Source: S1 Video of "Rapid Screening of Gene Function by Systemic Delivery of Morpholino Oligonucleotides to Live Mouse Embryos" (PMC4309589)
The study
The authors inject antisense morpholino oligonucleotides, meant to block chosen genes, into the heart of explanted 11.5 dpc (days post coitum) mouse embryos, then culture organs such as gonads and pancreas and examine marker expression.

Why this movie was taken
It demonstrates the injection procedure. One whole embryo, from an X-linked GFP line on an outbred Swiss albino background according to the methods, is kept in PBS with the placenta attached and the amniotic sac opened. A pulled glass capillary needle is aimed at the left ventricle of the beating heart. The injected liquid is marked with blue food dye; the dye shows where the liquid is, not gene activity. The caption says only "a construct", so which morpholino, if any, is unsure. Colour view through a stereomicroscope (Olympus SZX-12), single panel, no labels. No clock or scale bar is visible in the frames supplied; frame interval and playback speed are not stated. The last usable frame is much darker overall, possibly a video fade.

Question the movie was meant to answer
After injection into the heart, where in the conceptus does the dye appear, if anywhere beyond the injection site, and how soon?

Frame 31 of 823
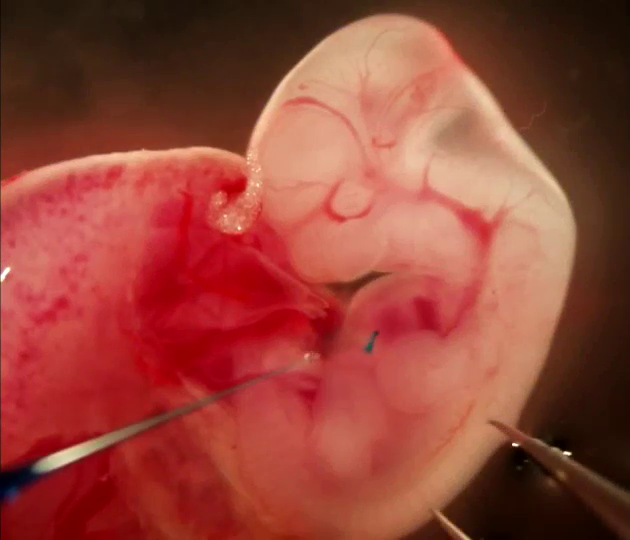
The circulation of an 11.5 dpc mouse embryo is still filled with its own blood, and the dye has not visibly entered it. Haemoglobin in the red cells supplies the contrast, marking the heart in the chest above the forelimb bud, the branching vessels over the brain and around the eye, and the large vein, probably the anterior cardinal, draining the head toward the heart. The placenta and its membranes lie beside the face, also rich in blood.

At this stage, the ventricles normally pump blood through the outflow tract and arch arteries to the head and dorsal aorta. The umbilical artery, single in the mouse [PMC11137303], carries part of it to the placenta, and veins return it to the heart. Liquid placed in a beating ventricle should therefore be spread by the embryo's own pumping, and the experiment tests how far and how fast.

The forceps steady the back while the needle approaches the chest. A small dye patch lies beside the heart, roughly in line with the needle, so it may be liquid within the fine glass tip or a little that has escaped at the chest wall. Head vessels show no dye. The heart is beating: as the picture fades in, the atrium narrows while blood deepens in the ventricle, as expected when an atrium empties into it.

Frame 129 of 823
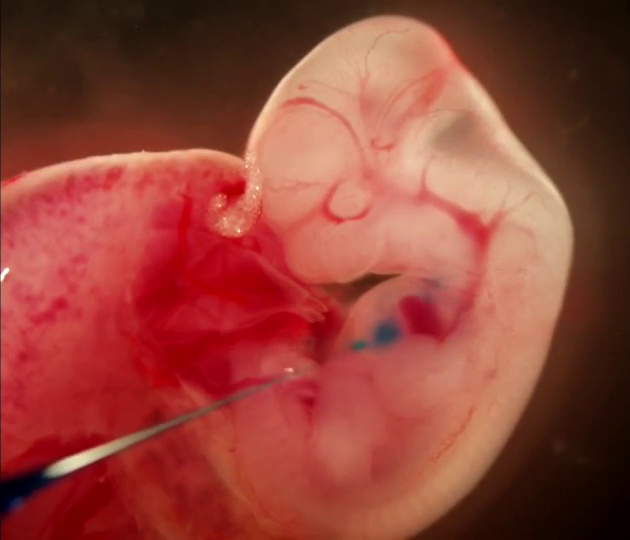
The heart has taken up the dye and has already pumped out its first load. Dye appears in the ventricle at about frame 85 as a small patch and spreads and darkens for some 30 frames. The atrium then narrows, the ventricle reaches its fullest and darkest, and within about six frames (113–119) it shrinks and pales. In that same moment a dyed streak arches from the ventricle over the atrium and appears beneath the jaw, where the outflow tract and pharyngeal arch arteries lie. Atrial emptying followed by ventricular ejection explains this order; diffusion or leakage into the pericardial space would not deliver dye in one step at the instant of contraction.

The atrium has also narrowed twice before, near frames 31 and 72, so the beat takes about 40 file frames; without a clock this gives no rate per minute. The atrium stays mostly blood-coloured but darkens a little at the ejection. Dyed outflow beside or behind it could cause that, or a little backflow, which endocardial cushions at this age normally limit.

The original fleck beside the heart shifts with the needle and stays aligned with it, favouring liquid in the glass tip. Head vessels and placenta show no dye yet.

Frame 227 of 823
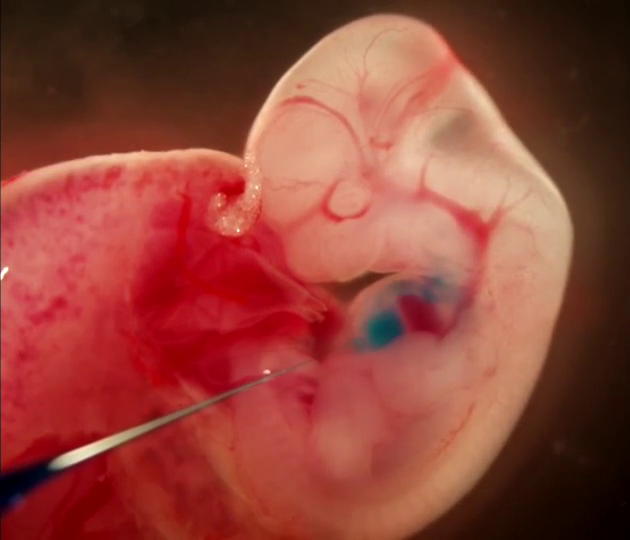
The heart ejects dye beat by beat while the ventricle is refilled, probably by continuing injection. Three more beats follow, at about frames 151, 187 and 223, and each shows the same order: gradual ventricular filling, a brief atrial narrowing, then rapid shrinking and paling of the ventricle. After each ejection the ventricle keeps more dye and less blood than before, as if injected liquid were displacing blood from the chamber.

The dye beneath the jaw builds in steps, one at each ejection, with almost no change between them. This fits liquid driven through the outflow tract into the arch arteries, which normally feed the carotids and dorsal aorta. Dye along the heart's outer contour darkens as the ventricle fills and pales when it contracts, so it probably lies mostly within the heart; a still pool in the pericardial cavity would not behave this way, though a little leakage remains possible.

A very faint diffuse tint begins in the lower trunk after the third ejection and in the jaw tissue around the fourth, probably dye in many deep small vessels. The atrium remains mainly blood-coloured but darkens slightly with each ejection, a timing that suggests neighbouring dyed outflow or slight backflow before any venous return. Brain vessels and placenta show no dye.

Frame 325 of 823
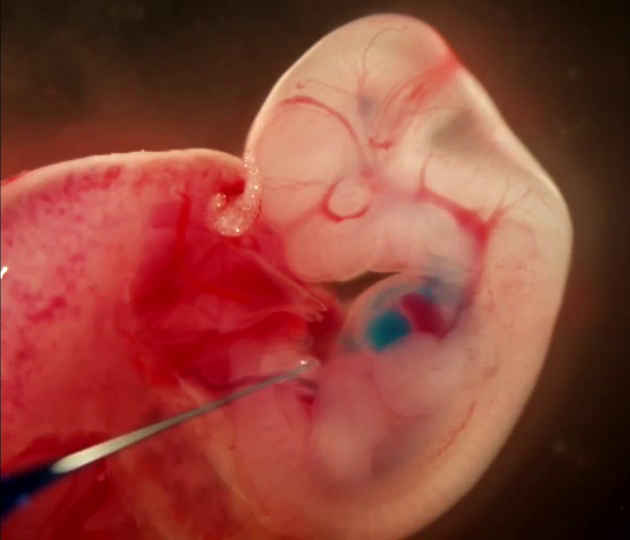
The embryo's own circulation now delivers dye to the head. A faint dye-tinted patch emerges deep between the forebrain and midbrain from about frame 271, after the fifth dye-carrying ejection, with a weaker tint behind the eye. Both lie far from the injection site. Pumping through the arch arteries and internal carotids into brain vessels explains this better than diffusion or pericardial leakage, neither of which should reach the brain this way.

The heart beats twice in this interval, near frames 255 and 305. That gap is about 50 frames, longer than the usual 38 or so, so one beat came late. The ventricle pales at each ejection and darkens again before the next, and its residual dye deepens, so injection probably continues.

The diffuse tint in the lower trunk strengthens, which fits dye carried down the dorsal aorta into deep vessels, although no vessel outline is visible there. Dye beneath the jaw also reaches slightly behind the cardinal vein, perhaps marking the aorta.

A vessel beside the needle, probably in the umbilical cord, has lost its pure blood tone and could now carry dye mixed with blood, but the moving needle makes this unsure. The placental disc shows no dye. The cardinal vein remains blood-coloured, so venous return of dye is not evident.

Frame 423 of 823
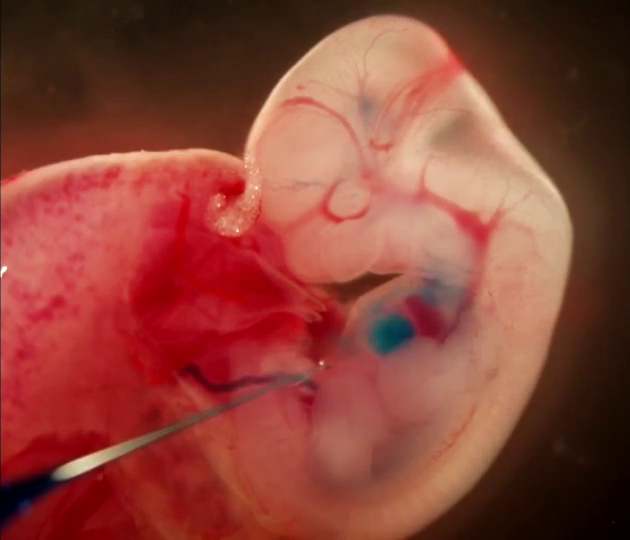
The embryo is now very probably pumping dye out along the cord as well as to the head and trunk. The cord vessel beside the needle darkens steadily, and the dyed stretch becomes distinct up to the bend where it meets the placental membranes. The colour stays within the winding vessel while the needle shifts, so my earlier doubt about the needle can largely be dropped. The umbilical artery, fed from the dorsal aorta, is the likeliest identity, because the cardinal vein remains blood-filled, whereas dye in an umbilical vein should first have crossed the placenta; a vitelline artery to the yolk sac is the main alternative.

The heart beats three times, near frames 345, 379 and 413. The brain patch deepens, and after the second of these beats a fine vessel in front of the eye begins to take up dye, strengthening the case for arterial delivery. The ventricle keeps a large dye load after each ejection, so supply continues.

The lower trunk darkens further without showing a vessel outline, probably because dye is filling many deep vessels. The placental disc shows no detectable dye, perhaps because little has arrived there. The atrium is somewhat darker than at the start, but dyed tissue lies beside it, so return to the heart remains unproven.

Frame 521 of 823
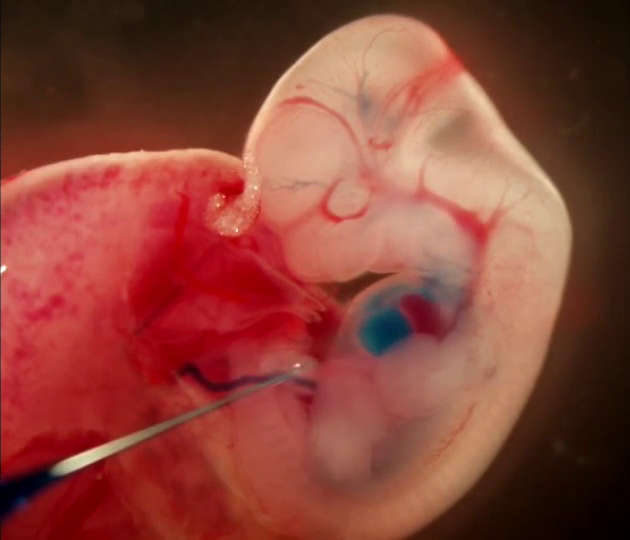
The embryo keeps carrying dye outward through its arteries, now into finer branches. Thin vessels fanning over the brain from the deep patch begin to take up dye, and the twig in front of the eye becomes sharper and darker. The tint follows the branching vessels, which supports spread within the vessels and probably marks branches of the internal carotid.

The cord artery stays strongly dyed as far as the membranes. Beyond it, after the beat near frame 493, a fine dark line emerges across the blood-rich membranes, starting at their base. It may be a dye-filled branch on the placenta's fetal surface or in the yolk sac; if so, dye has begun to enter the extraembryonic vessels, though a fold or shadow remains possible.

In the dorsal trunk, a small spot that was blood-toned before turns toward the dye's tone, perhaps the dorsal aorta or a branch, while the diffuse tint in the lower trunk and jaw tissue strengthens. Dye is therefore reaching the body as well as the head and cord.

The needle shifts back and forth and ends slightly farther from the heart. The ventricle nevertheless retains slightly more dye after each ejection although blood keeps entering from the atrium, so injection probably continues. The cardinal vein remains mainly blood-coloured, so venous return is still unproven.

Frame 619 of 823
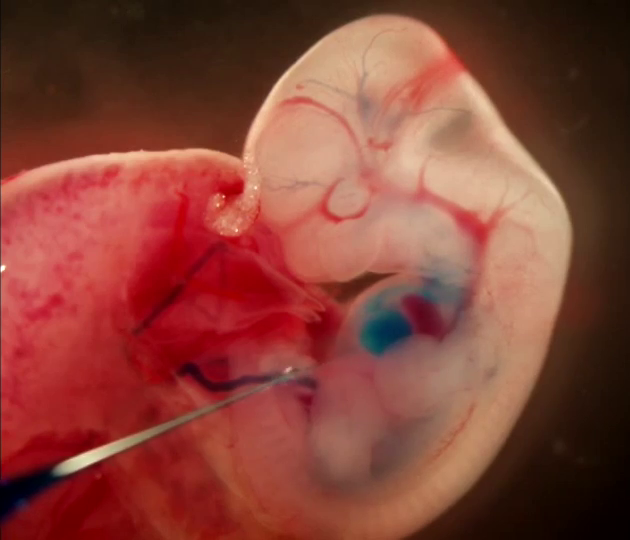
The embryo's arterial outflow now clearly reaches the extraembryonic vessels beyond the cord. The fine line across the blood-rich membranes darkens and fills from its base to a sharp bend while the membranes hold still, so a dye-filled vessel now explains it better than the fold or shadow I allowed earlier. After the beat near frame 565 a second limb starts to fill from that bend. This is probably a branch of the umbilical artery on the placenta's fetal surface, or a vitelline artery in folded yolk sac; both are fed from the dorsal aorta. The placental disc itself shows no detectable dye.

In the head, dye extends into longer, finer branches over the brain and into an artery running toward the midbrain–hindbrain boundary, while the larger veins stay blood-filled, as expected if dye is filling arteries ahead of veins. In the trunk, the dorsal spot and the diffuse lower area both darken further.

The heart beats three times, and the ventricle retains more dye after each ejection, which suggests that injection continues. The atrium becomes more maroon, part of a slow trend since the first dyed beat. That trend began too early to be venous return alone, so dyed tissue around the atrium or slight backflow must be considered; a contribution from returning dye is possible but unproven.

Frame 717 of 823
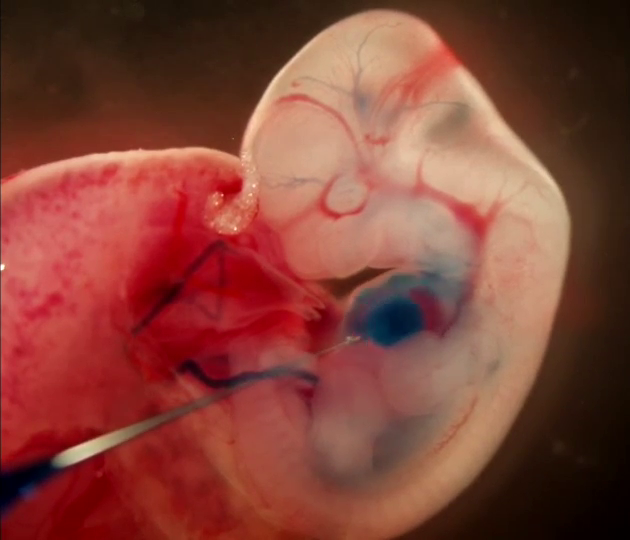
The embryo's arteries keep filling extraembryonic branches. The second membrane vessel darkens from its junction with the first and is followed by a finer loop running back beneath it, while the first darkens further. A branching tree that fills in order is what arterial delivery predicts, and it leaves little room for a fold. From about frame 645 a diffuse dark area also spreads around the base of the first vessel, perhaps a capillary bed or deeper vessel filling, or a small leak. Whether these vessels are umbilical or vitelline is still unsettled, and the placental disc shows no detectable dye.

The needle tip moves back to the chest wall beside the ventricle, nudging the embryo slightly. The ventricle ends at its deepest because it is at its fullest, just as the atrium has narrowed, immediately before it ejects. Dye around the heart's outline also deepens at that phase and pales after contraction, so it lies mostly within the beating heart; some pericardial leakage remains possible.

Dye delivery also continues within the embryo: the artery toward the midbrain–hindbrain boundary becomes clearly dyed, the jaw tissue takes on a broad tint, and the dorsal trunk spot and lower trunk darken. The atrium is more maroon than before, still without proof of venous return, because dyed tissue surrounds it.

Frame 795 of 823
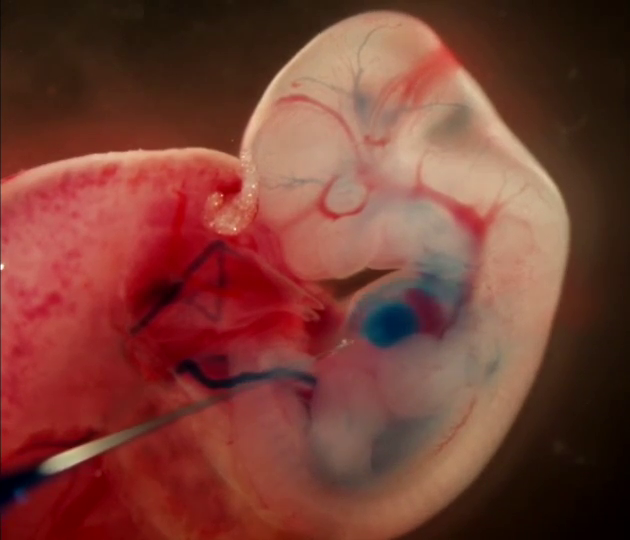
The heart completes its last clearly visible beats with its dye load. It ejects just after frame 717, near 750 and again at 785–793, when the ventricle's visible area falls by about 29% within eight frames after a brief narrowing of the atrium. The interval ends just after that contraction, with the ventricle compact and the atrium full again. The needle tip draws away and returns to the chest wall more than once without an obvious plume outside the body, so any external leak is small.

The embryo is still distributing dye. The membrane vessels darken further, the diffuse dark area at their base expands, and the cord artery deepens before the picture starts to dim. The compact spot in the dorsal trunk becomes clearly dye-toned, probably the dorsal aorta or a branch, and the diffuse lower-trunk tint reaches its strongest. Dye therefore reaches head, trunk and cord routes together.

The atrium continues its slow shift to maroon, but dyed tissue lies around it and the cardinal vein still looks blood-filled, so venous return is unproven. The placental disc shows no detectable dye although dye is visible through the blood-rich membranes beside it, so blood colour alone is an incomplete explanation. Dye in vessels does not show uptake by organ cells.

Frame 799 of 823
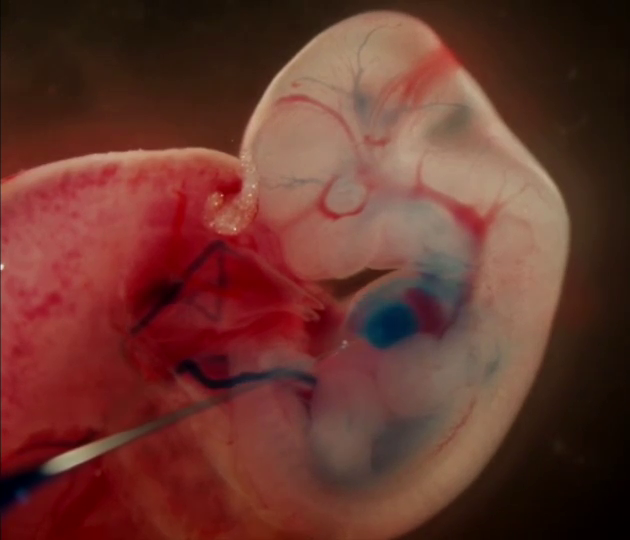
The embryo's dye distribution does not visibly change over these last few frames. The ventricle keeps its dense dye load and its edge shifts only slightly, which could be part of a beat but is too small to time one. Brain arteries, the cord artery and the branching membrane vessels hold the same pattern. The whole picture dims together, background included, so the darker tissue is probably a video fade and not more dye or failing circulation.

The large head veins, including the cardinal vein, still look blood-red while arteries on both the head and cord routes carry dye. That contrast is what a first arterial filling predicts, with little dye yet returned through capillaries, or too diluted by blood to show. The atrium's maroon tone cannot settle this in fading light, and the placental disc still shows no clear dye.

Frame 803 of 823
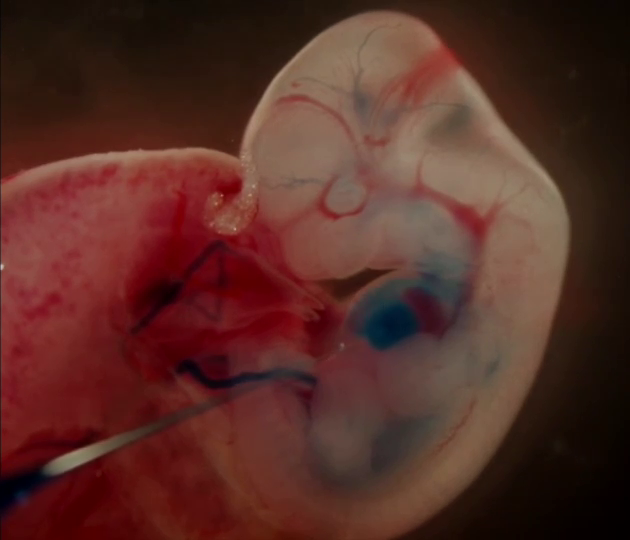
The heart is refilling after its last contraction while the embryo's dye pattern holds steady. The dyed ventricle widens by about 8%, mainly toward its apex and away from the atrium, and the blood-filled atrium narrows very slightly, the reverse of the contraction described shortly before. That fits the atrium draining into a relaxing ventricle. The dimming does not explain the widening, because the chamber is larger relative to its unchanged surroundings.

The brain arteries, cord artery and branching membrane vessels show no new branches and no loss of dye. The cardinal vein and its head tributaries remain blood-filled without visible dye, even close to the dyed pharyngeal region, so venous return is still undetected. The uniform dimming also darkens the background, so it does not indicate more dye or failing circulation. Over so few frames, this stability cannot show whether filling has finished.

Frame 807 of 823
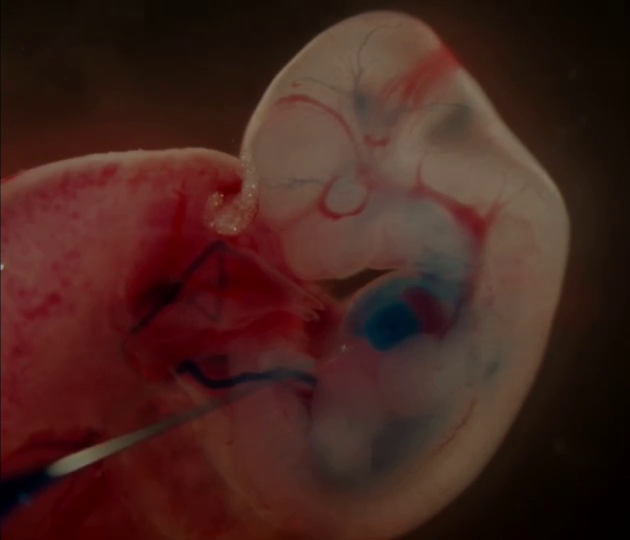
The ventricle goes on filling between beats, and its dyed area grows by about another 10% while the atrium changes little. This slow, smooth enlargement resembles the filling phase of earlier beats, so the heart has not stopped. Brain arteries, the cord artery and the membrane branches keep the same pattern, while the whole view, background included, dims further as in a video fade.

The head veins still converge on the cardinal vein as blood-filled channels beside the dyed pharyngeal region, so dye has not visibly crossed the head's capillaries and returned. The soft grey patch near the midbrain–hindbrain boundary was there before injection and is probably a fluid-filled brain ventricle seen through its thin wall against the dark background, so the patch as a whole should not be counted as delivered dye. It has, however, gained a slight dye tint during the recording, and the fine dyed line along its edge looks like the artery that supplies this region.

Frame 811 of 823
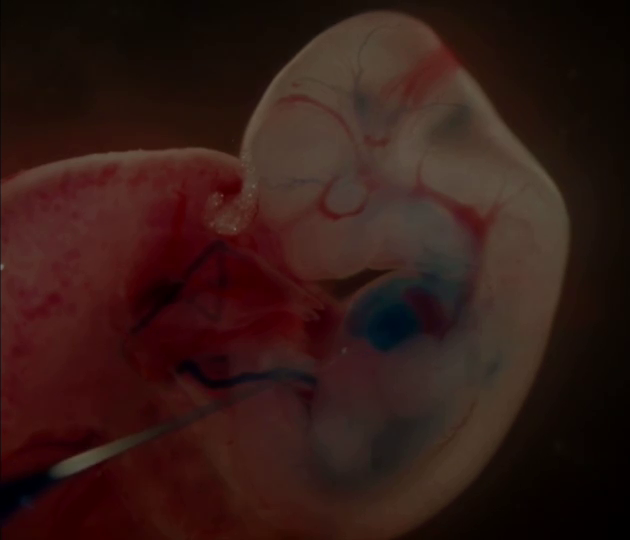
The ventricle continues to fill between beats, enlarging by several per cent, while the brain arteries, cord artery and membrane branches neither gain nor lose visible dye. The cardinal vein and its head tributaries stay blood-coloured, so venous return remains undetected; as the fade deepens, a weak tint there or in the placental disc would be increasingly hard to see.

The diffuse tint in the lower trunk persists. It has no vessel-like outline, but it was absent before injection and built up during the recording while undyed back tissue nearby stayed constant, so the dark background seen through thin tissue cannot explain it alone. It most likely marks dye in deep trunk vessels or small vessel beds. It does not show which organs hold the dye, so it is not evidence of entry into gonads or pancreas.

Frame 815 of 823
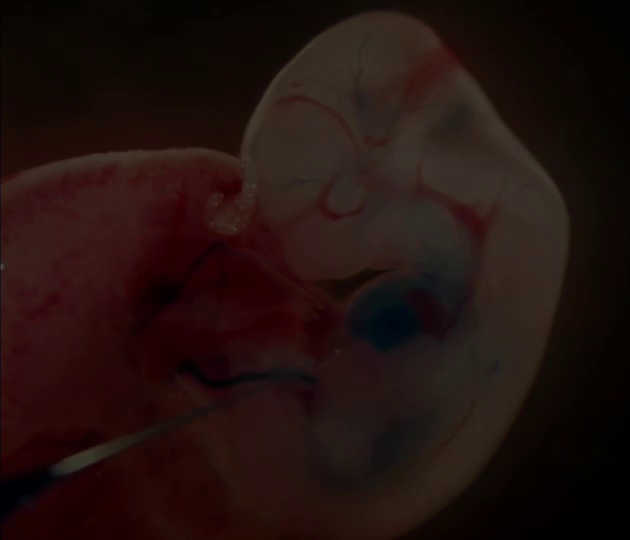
The ventricle nears the size it had just before its last contraction as the picture fades out, so the heart appears to be filling for another beat that the recording does not clearly show. The cord artery, membrane branches and brain arteries keep their courses. The finest brain twigs grow harder to see along with undyed tissue and background, so this is not washout.

The cardinal vein and its head tributaries can still be recognised as blood-filled, but a weak dye tint could no longer be excluded there, in the atrium or in the placental disc. The compact dorsal trunk spot, probably the dorsal aorta or a branch, and the diffuse lower-trunk tint both persist.

The recording thus ends with dye in the heart, very probably in arteries to the head, trunk and extraembryonic membranes, and as a diffuse tint in jaw and lower trunk. Venous return, passage through the placental disc and uptake by organ cells remain unshown.

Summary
The embryo's beating heart turns one local injection into wide arterial delivery, beat by beat. At frame 31 native blood fills the circulation, and the only dye lies near the needle, probably in its tip. Dye enters the ventricle at about frame 85. The heart then ejects about 19 times, roughly every 38 frames, always in the same order: ventricular filling, atrial narrowing, rapid ventricular shrinking. Dye beneath the jaw appears at the first ejection and builds in steps at the next ones, which ties the spread directly to the heartbeat.

Deep brain vessels take up dye from about frame 271, the cord artery by 325–423, a twig before the eye from about 390, and membrane vessels from about 510, branch after branch. A diffuse lower-trunk tint begins near 193 and grows to the end; a dorsal trunk spot turns dye-toned from 423–521 onward. Filling was still advancing when the video faded. The large head veins stay blood-filled.

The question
Dye goes from the ventricle to the pharyngeal region at the first ejection, the trunk after the third, brain vessels after the fifth, the cord by about the sixth, and membrane vessels after the eleventh. Delivery is thus rapid in heartbeats, but no time in seconds can be given. Stepwise arrival and vessel courses argue for circulation over diffusion. Tint around the heart mostly pulses with it, so pericardial leakage is probably minor. Passage through the placental disc, venous return, and entry into gonads or pancreas are not shown. Dye location also does not prove morpholino uptake or gene knockdown.

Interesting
First, arteries carry dye while the large head veins show none clearly, even late. The atrium does become steadily more maroon, but this starts with the first ejection, too early for venous return alone; dyed tissue around it or slight backflow are likelier at first. Dilution, slow capillary transit or weakened flow could keep veins clear. A timed fluorescent tracer with labelled red cells would separate these.

Second, the cord artery and membrane vessels are densely dyed while the placental disc changes no more than undyed back tissue. Since dye shows through the blood-rich membranes, blood colour alone hardly hides it; high placental resistance after explantation, a route to the yolk sac instead, or depth could. A diffuse dark area at the base of the membrane vessels may be a filling vessel bed or a leak. Confidence is moderate. Doppler flow and sections after a fixable tracer would test it.

Third, blood-filled vessels over the dorsal midbrain are stable before dye enters, then grow steadily more prominent to the end. Added volume or impaired cardiac filling could congest head veins; slow head tilt could add to it. I am confident of the trend, not the cause. Vein diameters could be compared across injected volumes, needle-only controls and uninjected embryos.

